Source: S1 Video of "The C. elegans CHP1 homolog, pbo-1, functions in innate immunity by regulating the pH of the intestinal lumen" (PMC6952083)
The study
The authors feed living C. elegans a pH-sensitive fluorescent dye, film the intestine, and compare wild-type animals with mutants in genes linked to proton transport, and animals on harmless bacteria with animals on pathogens.

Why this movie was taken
It is the wild-type reference. One N2 (wild-type) young adult, kept on the non-pathogenic E. coli strain OP50, was fed the dye KR35 (10 µM, 15-30 min) and filmed crawling freely on a plate. KR35 is strongly fluorescent in acid and non-fluorescent when deprotonated. Intensity is shown as a rainbow heat map: black is least fluorescence (low acidity), red is most (high acidity). Single panel, widefield fluorescence stereomicroscope, acquired at 10 frames per second; the clip covers about 30 s. The authors paused the video at one point and added an arrow. No clock or scale bar is visible in the frames supplied. Which end is the head is not labelled in those frames.

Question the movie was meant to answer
How is acidity distributed along the intestine of a wild-type animal, and does that distribution change over time?

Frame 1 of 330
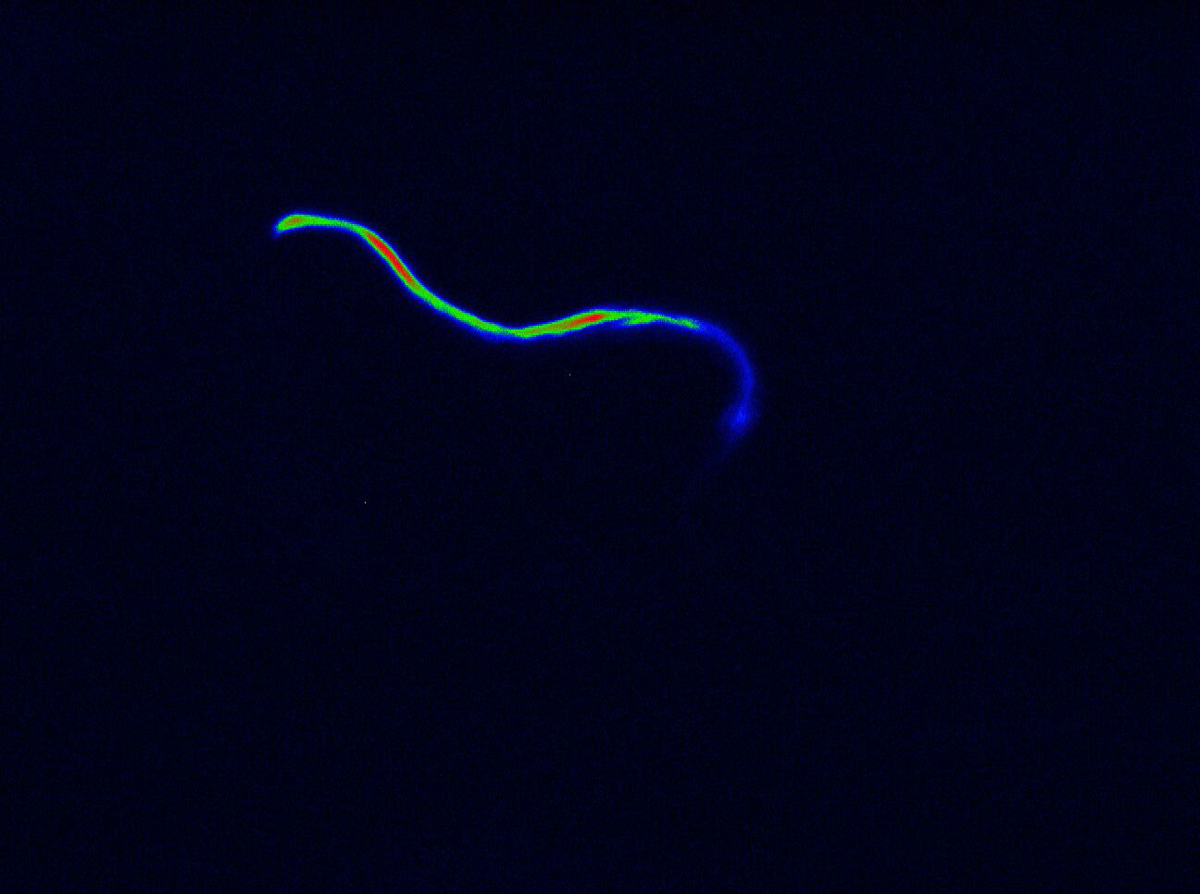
The intestine of this young adult is a tube of 20 epithelial cells, joined mostly in pairs around a narrow lumen. From other work, the pharynx pumps in crushed bacteria, V-ATPases on the apical membrane help acidify the lumen, and a calcium-driven defecation program mixes and expels the contents roughly every 45-50 s on food. Proton movements across the gut cells are tied to that rhythm, so luminal pH could vary in time as well as along the tube. KR35, swallowed and fluorescent when protonated, probes both.

At this moment the lumen is strongly but unevenly acidic. KR35 lights a continuous thread from one blunt end through most of the gut, with two strongest stretches separated by intermediate signal. Near the far end it falls steeply to a weak segment, with a slightly brighter patch before it fades out. That weak segment is probably the anterior intestine, since known gradients run from less acidic in front to more acidic behind, but the head is unlabelled and movement must confirm it. The dim region may be less acidic or simply hold less dye, and the strongest stretches could partly reflect a wider, fuller lumen. A single frame cannot show whether this pattern is stable.

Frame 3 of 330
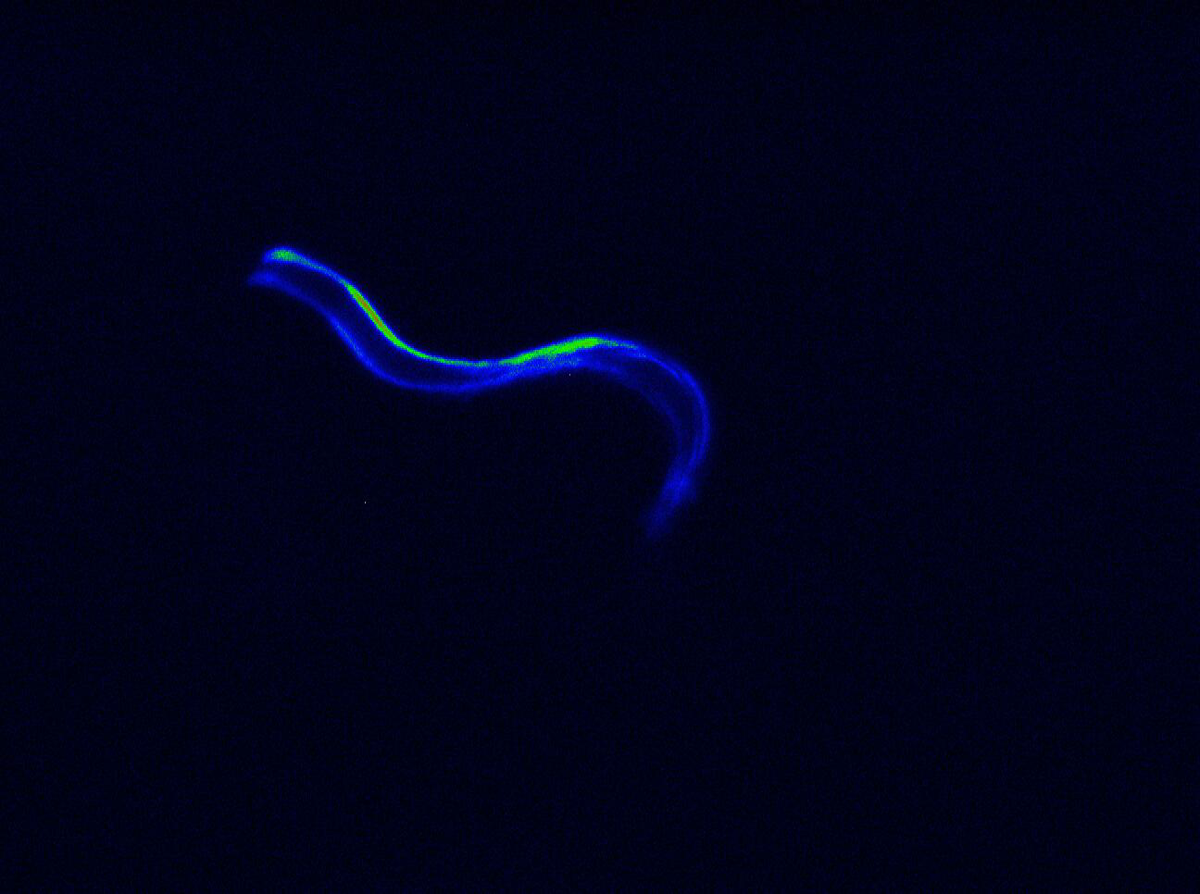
The gut probably keeps the same acid pattern across these 0.2 s; the apparent loss of acidity is best explained by motion. KR35 now traces two parallel threads, but they are probably one lumen caught at two positions during each exposure, which splits its light and pushes both copies down the heat map. They share the same bends, blunt end and weak far segment, and when first doubled each carries both strongest stretches. One worm has no second gut, and the two walls of a single lumen would not end as separate, offset tips.

Absolute intensity therefore cannot be read as pH here, but the order along the gut survives: two strong stretches with weaker signal between them, then the weak segment. The animal shifts broadly sideways with its posture largely preserved, unlike crawling, in which a body wave carries the worm along its own track. The plate was probably moved, so this displacement does not identify the head.

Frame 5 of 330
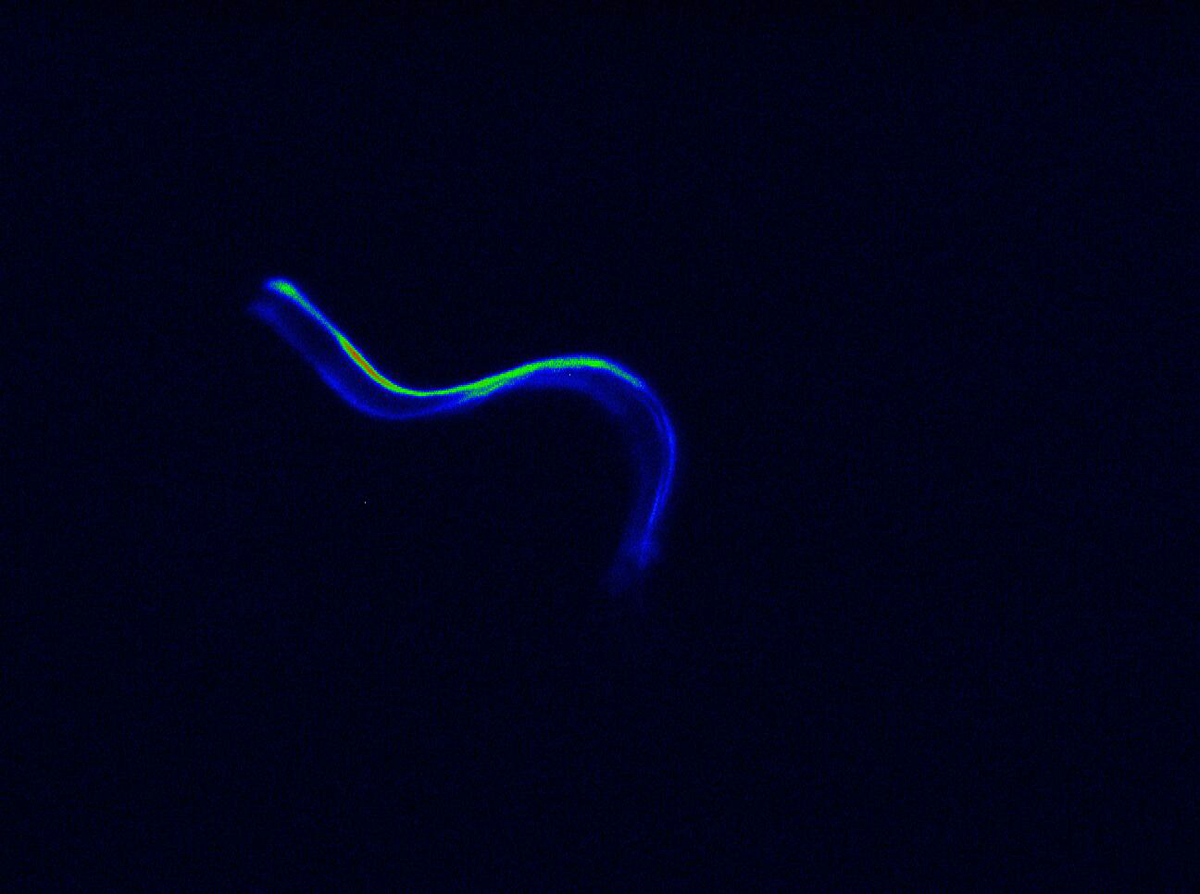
The gut is still acid, and its apparent loss of acidity was not physiological. Midway through these 0.2 s the two threads merge into one lumen and KR35 returns near the top of the heat map in both strongest stretches. The thread then splits and dims again. Proton transport across the whole gut is unlikely to swing down, up and down within tenths of a second, so this supports the single moving lumen proposed earlier. The same order also holds when the lumen is sharp: two strong stretches, intermediate signal between them, then a steep fall into the weak segment with its small terminal patch.

The movement is no longer purely sideways. The weak end advances about twice as far as the blunt end, and the body appears to slide around its bend in that direction. This hints that the weak end leads, as a head would in forward crawling, but continued plate movement and possible backing up leave the head unconfirmed.

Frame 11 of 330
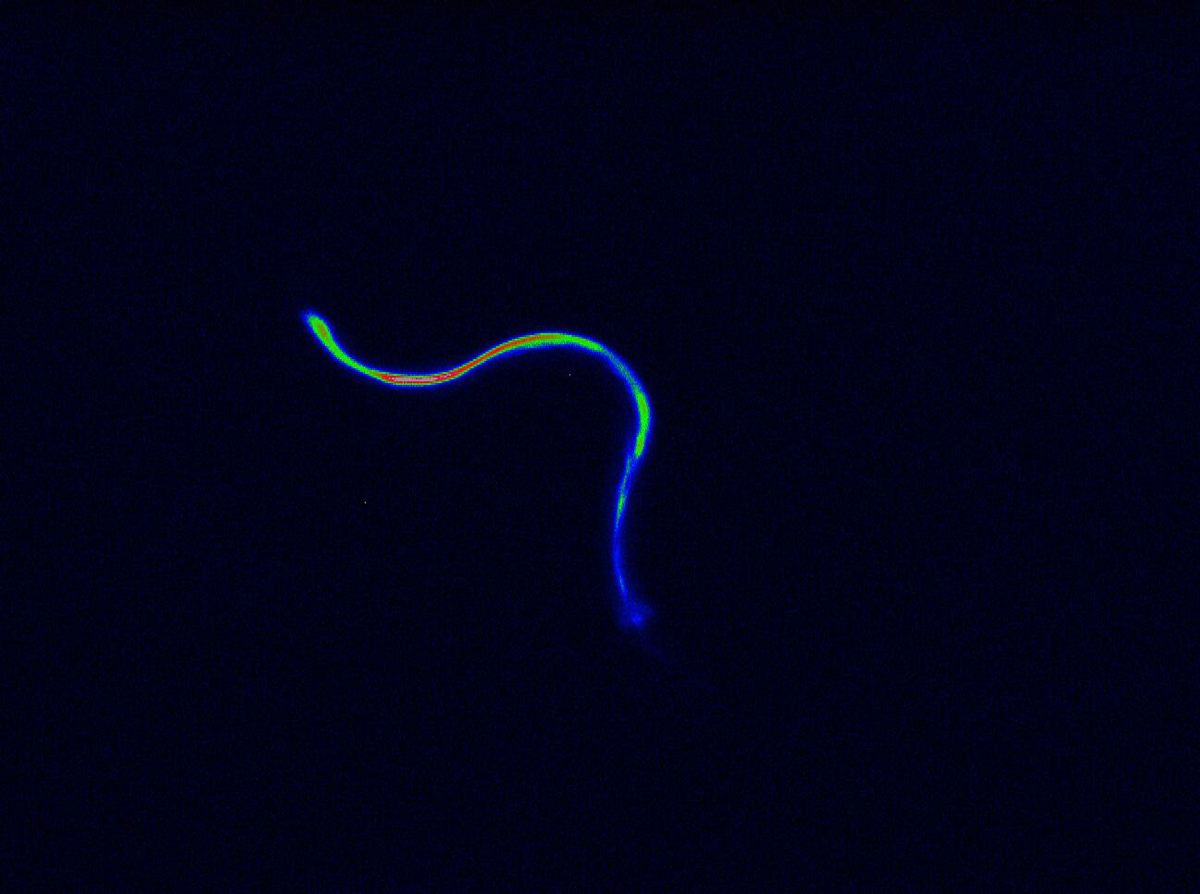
The worm is now crawling with its weak-signal end leading, carrying its acid pattern along. Apart from one brief sideways jolt that doubles the lumen again, the bends stay nearly fixed while the body threads through them: the blunt end slides toward the first bend, the edge of the strong signal passes around the last, and a new bend forms near the leading tip. Forward waves start at the head, so this strengthens the case that the weak segment is anterior. A reversal, with the tail leading, remains possible.

The KR35 pattern travels with the tissue. The two strongest stretches, now almost joined, stay about the same distance from the blunt end, and the steep fall keeps its distance from the terminal patch, so no acid front is advancing along the gut. A slight dip develops just behind that fall as the gut rounds the bend. It probably reflects luminal squeezing, shifting contents or focus, since intensity alone cannot separate these from a pH change.

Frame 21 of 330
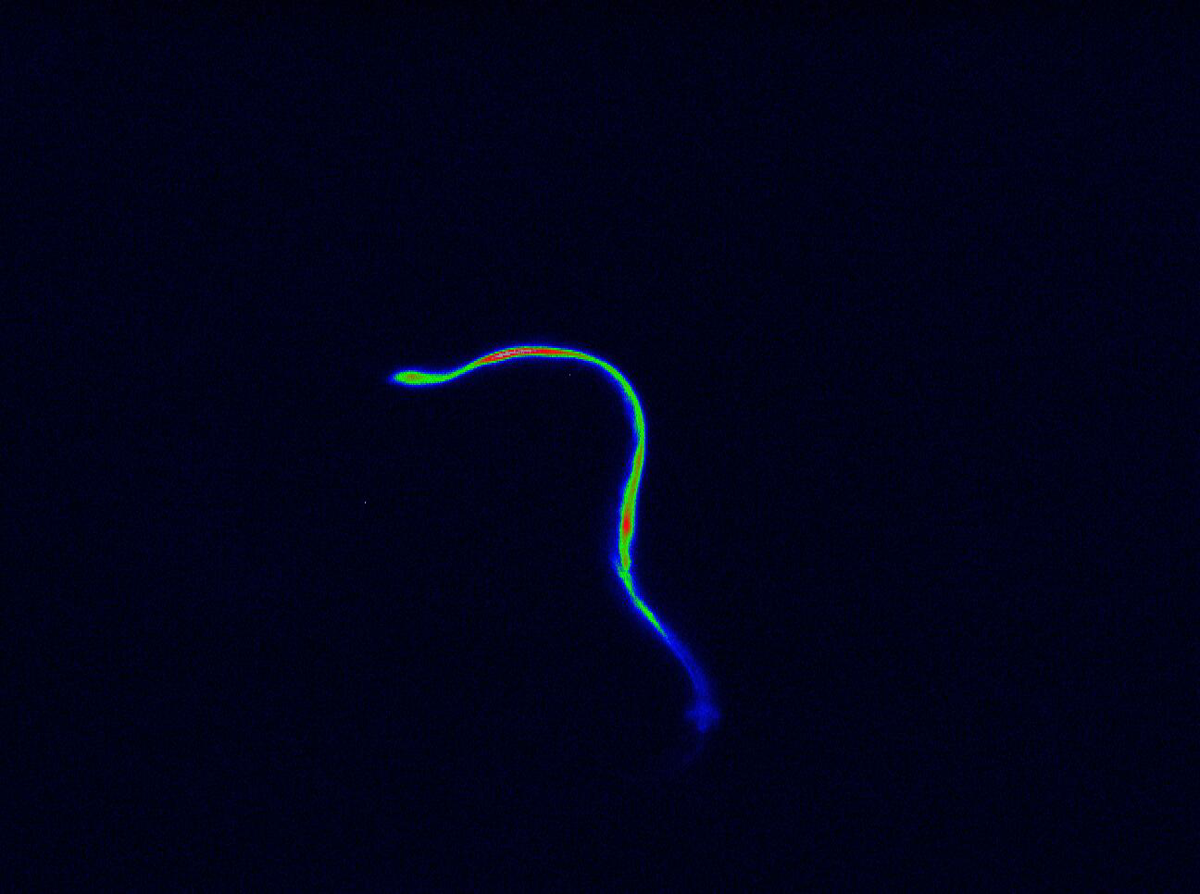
Signal rises in what is probably the anterior gut, within a single second of crawling. Just behind the steep fall, KR35 climbs in stages to a compact strong spot, the earlier dip fills, and a thin intermediate streak strengthens in the near part of the weak segment. The fall keeps about the same distance from the terminal patch, which stays dim, so the same tissue brightens while the most anterior gut does not.

Meanwhile, the main strong stretch shortens at its forward edge as it enters the bend. Signal thus drops at the bend and recovers past it, which favours squeezing of fluid along the lumen or changes in focus, though true acidification near the fall remains possible. Other KR dye work describes brief anterior acid transitions once per defecation cycle; this modest rise is not enough to call one.

The faint tip ahead of the patch swings from one side to the other, starting a new bend, as a foraging head would. Its length could fit a pharynx, further supporting a weak anterior end.

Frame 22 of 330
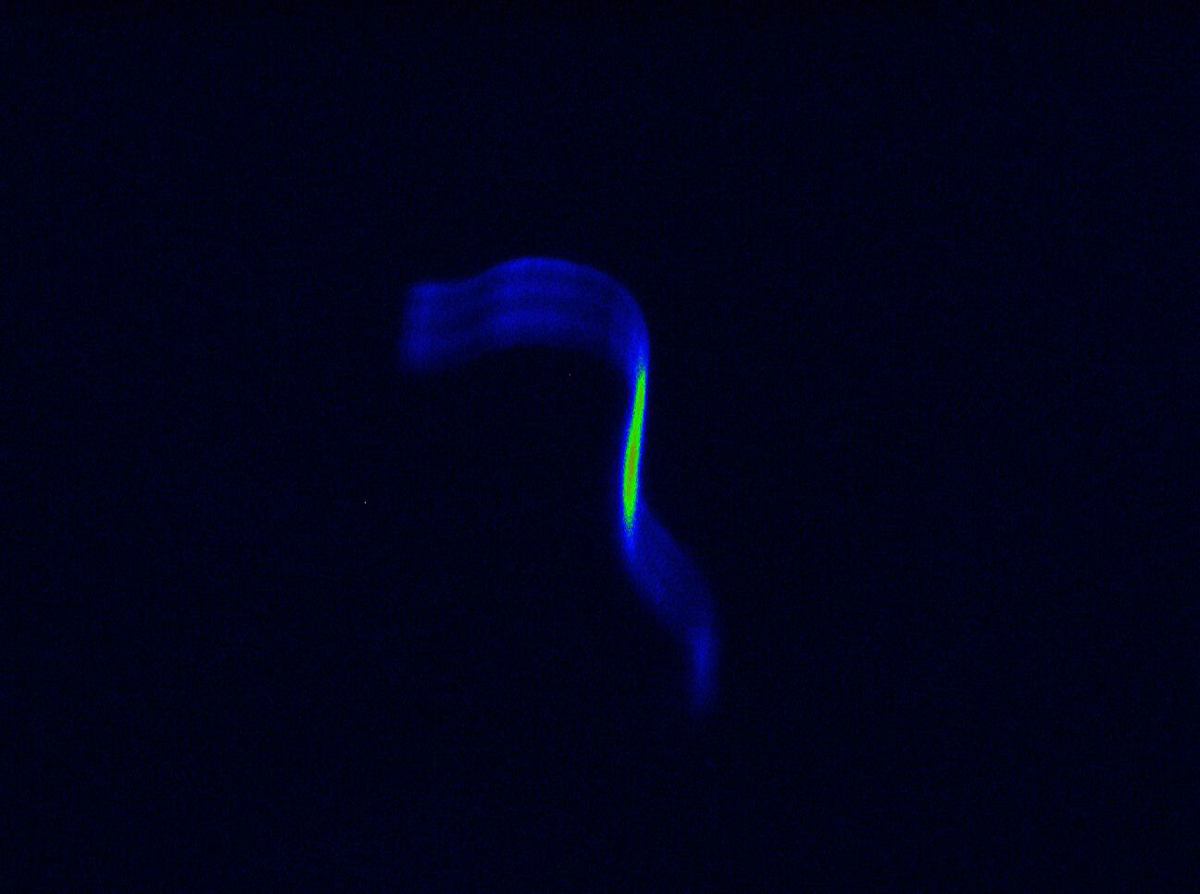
The gut has almost certainly not lost its acid in this 0.1 s; the whole worm was carried sideways during the exposure, probably by another plate movement. The blunt end and the terminal patch smear by similar distances in the same direction while the body keeps its bends, which fits passive transport rather than a crawling wave or a gut contraction.

KR35 stays fairly strong only where the mid-gut lies nearly parallel to that movement, because its light smears along its own length. Segments lying across the movement spread theirs into broad, faint bands. The surviving bright stretch is therefore not a newly acidified compartment, and the dim posterior gut has not become neutral. The same averaging hides the compact spot behind the steep fall, so this frame cannot show whether the recent anterior rise persists.

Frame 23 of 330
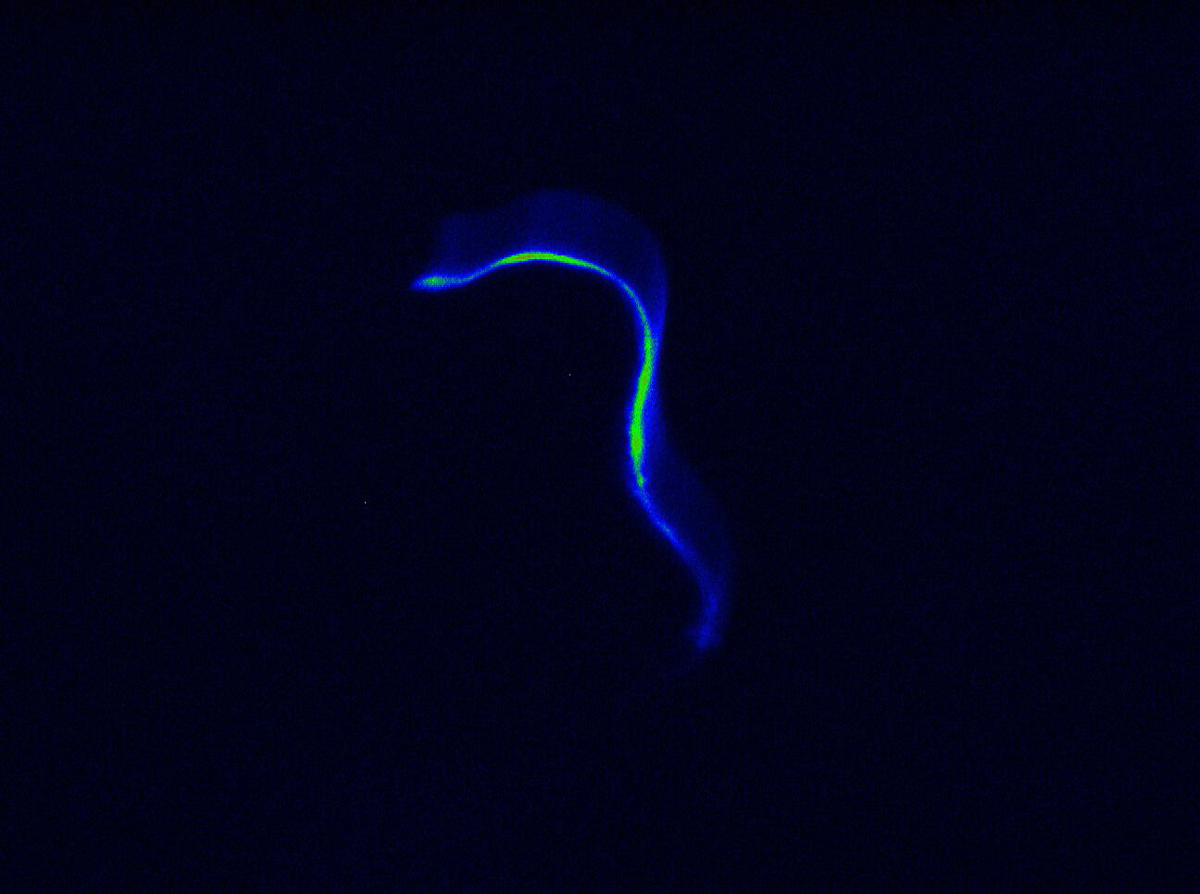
The gut has kept its acid pattern: as the lumen sharpens again within 0.1 s, KR35 returns along the posterior gut that looked almost dark. This supports the earlier reading that motion, not proton transport, caused the dimming. The worm evidently stayed near one position for part of this exposure and was carried sideways during the rest, leaving a faint smear beside an otherwise preserved posture.

Two strong stretches are again separated by intermediate signal at the bend, and a small bright pocket sits at the blunt end beyond a thin, weaker piece of lumen. That uneven filling probably reflects lumen width and contents as well as pH. Signal still falls steeply toward the presumed anterior end, where the segment stays weak and the patch dim. The strong signal reaches right up to that fall, so the recent anterior rise may persist, but peaks below the top of the heat map cannot be compared with earlier ones because motion still spreads some light.

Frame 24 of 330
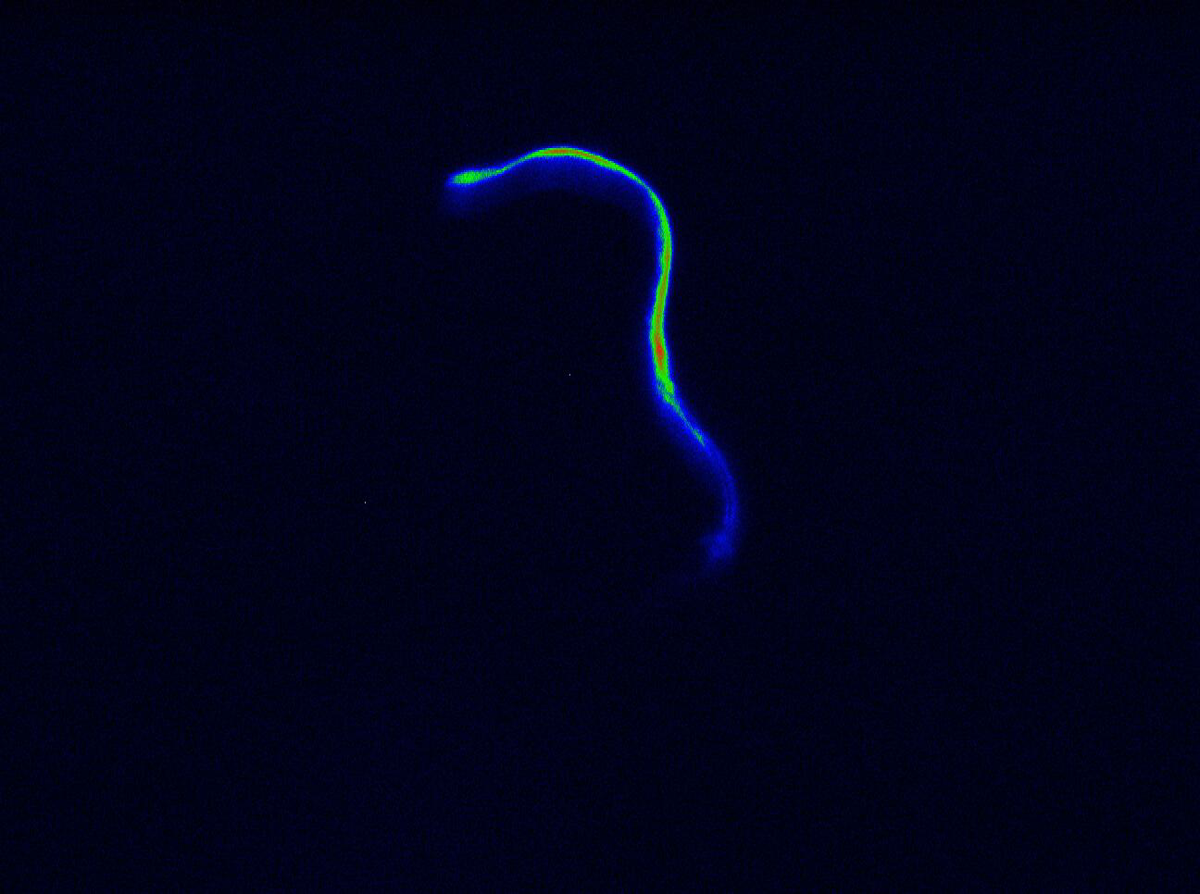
The gut holds a steep acid pattern, and the anterior rise seen before the jolt appears to have survived it. As the lumen sharpens, KR35 climbs back toward the top of the heat map in both strong stretches within 0.1 s. The blunt end and terminal patch move by similar distances while the bends persist, so this again fits passive transport; the faint smear beside the body shows that some light is still being spread.

The strongest spot now lies a short way behind the steep fall, and a thin intermediate streak runs from it into the near part of the weak segment. Such a narrow streak is probably acidic fluid in a nearly closed lumen, so its lower signal may reflect less dye rather than higher pH. The rest of the presumed anterior gut and its patch stay dim. At the blunt end, the bright pocket remains set apart by the same thin neck, supporting uneven filling of the posterior lumen rather than a blur effect.

